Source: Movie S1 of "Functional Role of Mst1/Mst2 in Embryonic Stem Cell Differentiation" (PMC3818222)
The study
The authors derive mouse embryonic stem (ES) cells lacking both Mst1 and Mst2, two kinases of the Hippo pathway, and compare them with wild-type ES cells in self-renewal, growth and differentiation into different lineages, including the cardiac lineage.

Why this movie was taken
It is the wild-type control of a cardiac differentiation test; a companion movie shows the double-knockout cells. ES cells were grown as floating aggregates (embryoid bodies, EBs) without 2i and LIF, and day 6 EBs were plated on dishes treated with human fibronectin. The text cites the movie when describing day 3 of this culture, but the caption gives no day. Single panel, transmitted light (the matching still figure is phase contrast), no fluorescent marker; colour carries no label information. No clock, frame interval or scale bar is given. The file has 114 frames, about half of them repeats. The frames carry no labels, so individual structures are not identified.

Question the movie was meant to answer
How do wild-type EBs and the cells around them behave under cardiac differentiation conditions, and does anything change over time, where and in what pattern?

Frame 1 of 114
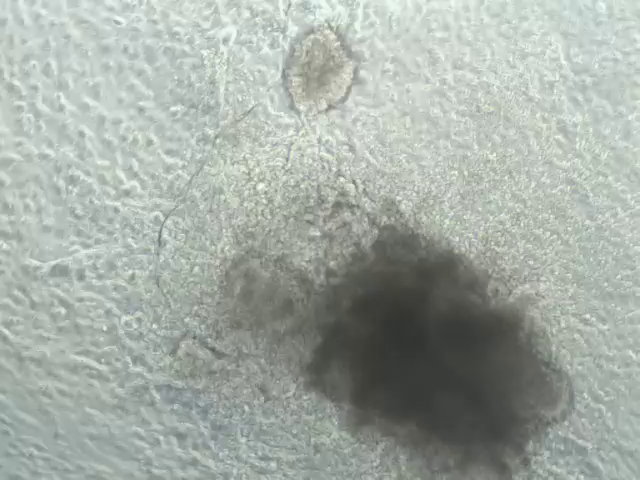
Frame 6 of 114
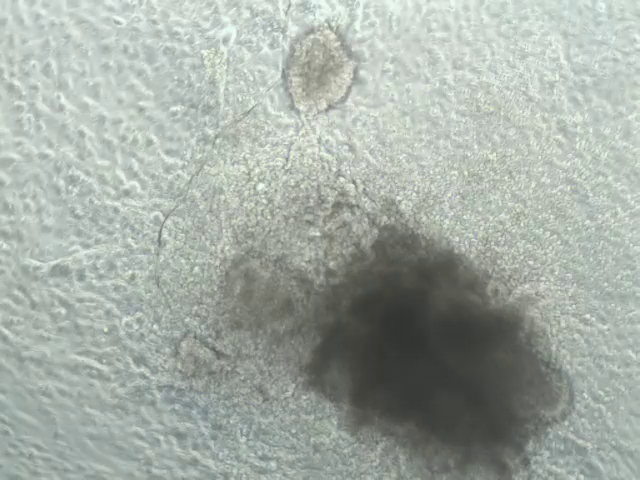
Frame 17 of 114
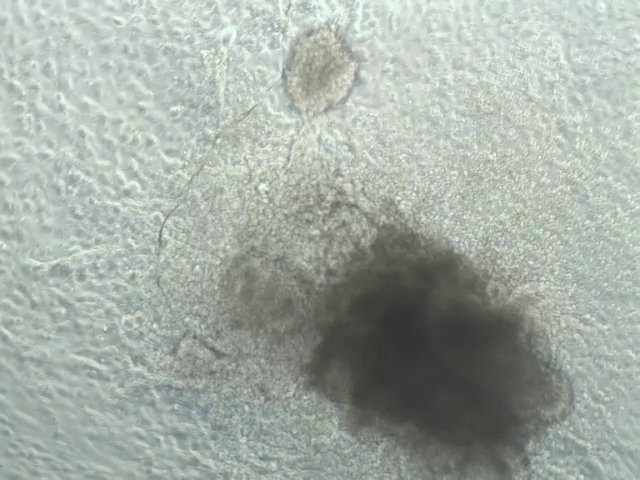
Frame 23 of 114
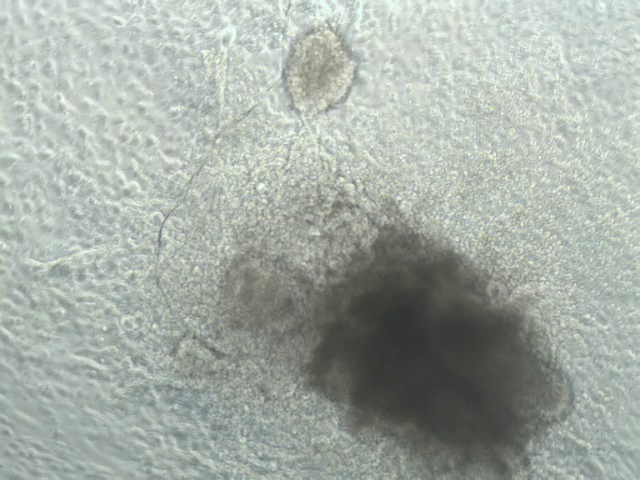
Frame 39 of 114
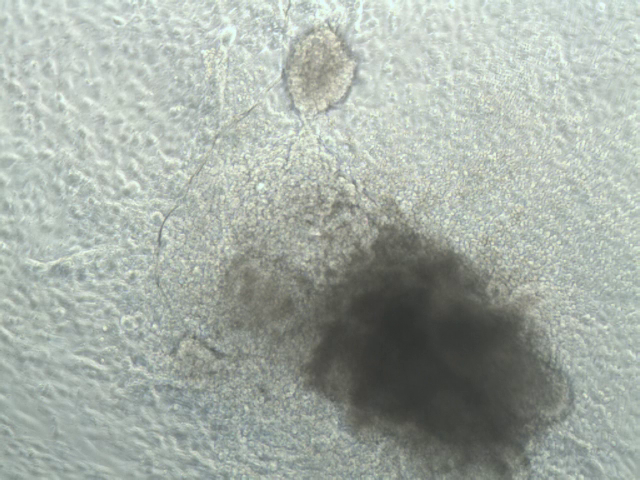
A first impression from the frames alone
The far flank contracts before alternate mound beats, in the same order both times, and skips the beats between. Seen: the flank is displaced at 6 and 67 and lets go as the mound pulls (12-17, 72). No flank pull was noted before the mound beats at 45 and 100. In the first event the flank is still about half displaced one renewed image later (12), so its pull lasts about as long as the sampling step. A similar pull before beats 2 or 4 should then have left a trace in one image. The flank-then-mound order is compatible with one fixed sequence caught at slightly different moments. Inference: this could be two-to-one conduction between weakly coupled cardiac patches, a slower flank pacemaker, or chance coincidence of independent rhythms. Several beating foci per EB are known; a conserved order with alternate dropout is not explained by the background. Only two flank events support it.

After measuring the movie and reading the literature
A second beating patch joins alternate beats
In one clump of mouse stem cells turning into heart muscle, the main patch beats four times in the clip while a separate patch at its side clearly twitches only twice, just before the first and third beats, which may be two independent or loosely linked rhythms and is too few events to tell.

The clip shows one plated wild-type embryoid body: a dark core, a mound to its upper left, a small spheroid above and a flank at the left. About 21 images are independent, one per 5.5 file frames.

The observation holds. Flow against a resting image shows two contraction centres active at different times. The mound contracts in four of four beats, first strong at 17, 45, 72 and 100. The flank draws in toward its own point, about 1.4 pixels from each side, at 6 (half relaxed at 12) and at 67, that is, before two of four beats. The images before the other two, at 40 and 96, score about zero. Block matching, a separate method, agrees: flank motion at 11, 16 and 71, none at 44 or 99. Background is still in both.

Some measurements go the other way. During beats 2 and 4 (45, 100) the flank score is 0.12-0.17 and the facing sheet shifts half a pixel. Drag by the mound is the simpler reading, since at 106 the mound is strong and the score zero, but a weak flank pull together with the mound is not excluded. The second flank pull was seen in one image only, so briefer pulls could fall between images. And image pairs 67/72 and 100/106, with similar peaks, begin very differently, so beat length or image timing varies. I claim no fixed lag.

A third patch at the bottom edge moves late in the beat: clearly in two of four, faintly (about 0.3 pixel, flow only) in the other two.

The cause is untested. The tests that matter, many beats at a known rate or a voltage or calcium signal, cannot be run here. The mound keeps its interval with or without the flank, so the flank is not simply its driver. Simulated flanks uncoupled to the mound gave the alternate pattern in 7-9% of two-pull runs and both pulls just before mound beats in 10-20%, for a pattern picked afterwards. An independent slower focus is my first choice; two-to-one locking is possible. 'Flank first' could also be 'flank late after the previous beat'.

The knockout movie does not beat and cannot test the ratio. The paper reports beating clumps and percentages, and Figure 6A is a still of this field; nothing seen there treats patches within a body (also). The nearest opened work shows cardiomyocytes joined through fibroblasts gaining and losing synchrony; ratio locking is known in paced spheroids. What remains is one small, real example of a known kind.

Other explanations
1. Two-to-one locking or conduction block, 25%. For: pulls about 61 frames apart, near two mound cycles (about 55) given sampling; in simulations of flanks uncoupled to the mound (periods 30-110 frames) 7-9% of two-pull runs gave the alternate pattern and 10-13% put both pulls just before any mound beat; up to 20% if the period is 50-65. Against: those odds are for a pattern chosen after seeing it; n=2; no drift test possible. 'Flank first' may equally be 'flank about three quarters of a cycle after the previous mound beat'.
2. Irregular flank firing, 20%. Two events cannot exclude it.
3. Pulls missed before beats 2 and 4, under 10%. Against: the first pull spans two images, so an equal pull would leave one if sampling is even. The second was seen in a single image, so a briefer or weaker pull could be missed.
4. Weak flank pull simultaneous with beats 2 and 4 (coefficients 0.12-0.17; facing sheet 0.5 px on the block grid). Not excluded; mound drag is simpler because 106 gives zero, but the mound pattern differs between early and late images. If true, the flank would shift its timing rather than skip.
5. Passive pulling by the mound as the cause of the pulls at 6 and 67: rejected, mound coefficient 0.00 at both.
6. Drift, focus, codec: rejected (background still in two methods; absent in Movie S2).
7. Uneven image times: not excluded. At 67 and 100, 5 and 6 frames before look-alike peaks at 72 and 106, the mound coefficient is 0.00 and 0.58. This counts against any exact lag.

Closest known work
Nearest: PMC3123623 (opened at passages): cardiomyocytes joined through fibroblasts go from independent to synchronised beating, then sometimes lose and regain synchrony. Same: beating units with imperfect synchrony. Differs: engineered chains, electrical recording; no two-to-one in passages read.
PMC12900431 (opened at passages): hiPSC-cardiomyocyte spheroids paced through an attached spheroid show N:M entrainment; 2:1 locking described for the patient model. Differs: imposed pacing, human cells.
PMC5347996 (opened at passages): mouse plated EBs with beating foci, scored beating or not; no phase.
PMC5339708 (opened at passages): pacemaker site and propagation in hESC-CM monolayers.
PMC517946 and PMC8178324 (abstracts only): asynchronous myocytes synchronise on contact or clustering.
Left as new: only the instance, two patches of one EB seen at a 2-in-4 ratio. Searches were limited to open titles and abstracts.

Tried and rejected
Drift and compression and passive traction at 6 and 67: rejected. Knockout movie: no motion. Fitting all beats by eye to one mound waveform failed for 67/72 versus 100/106, so no lag is quoted. Failed runs: dense flow on all frames returned nothing (redone in 11); phase correlation stopped on an unsupported argument (replaced by block matching, 34). My earlier wording that the bottom patch moves in all four beats was too strong: clear in 2, faint in 2. My earlier argument from the zero flank score at 72 was circular, since that event is the mound template.

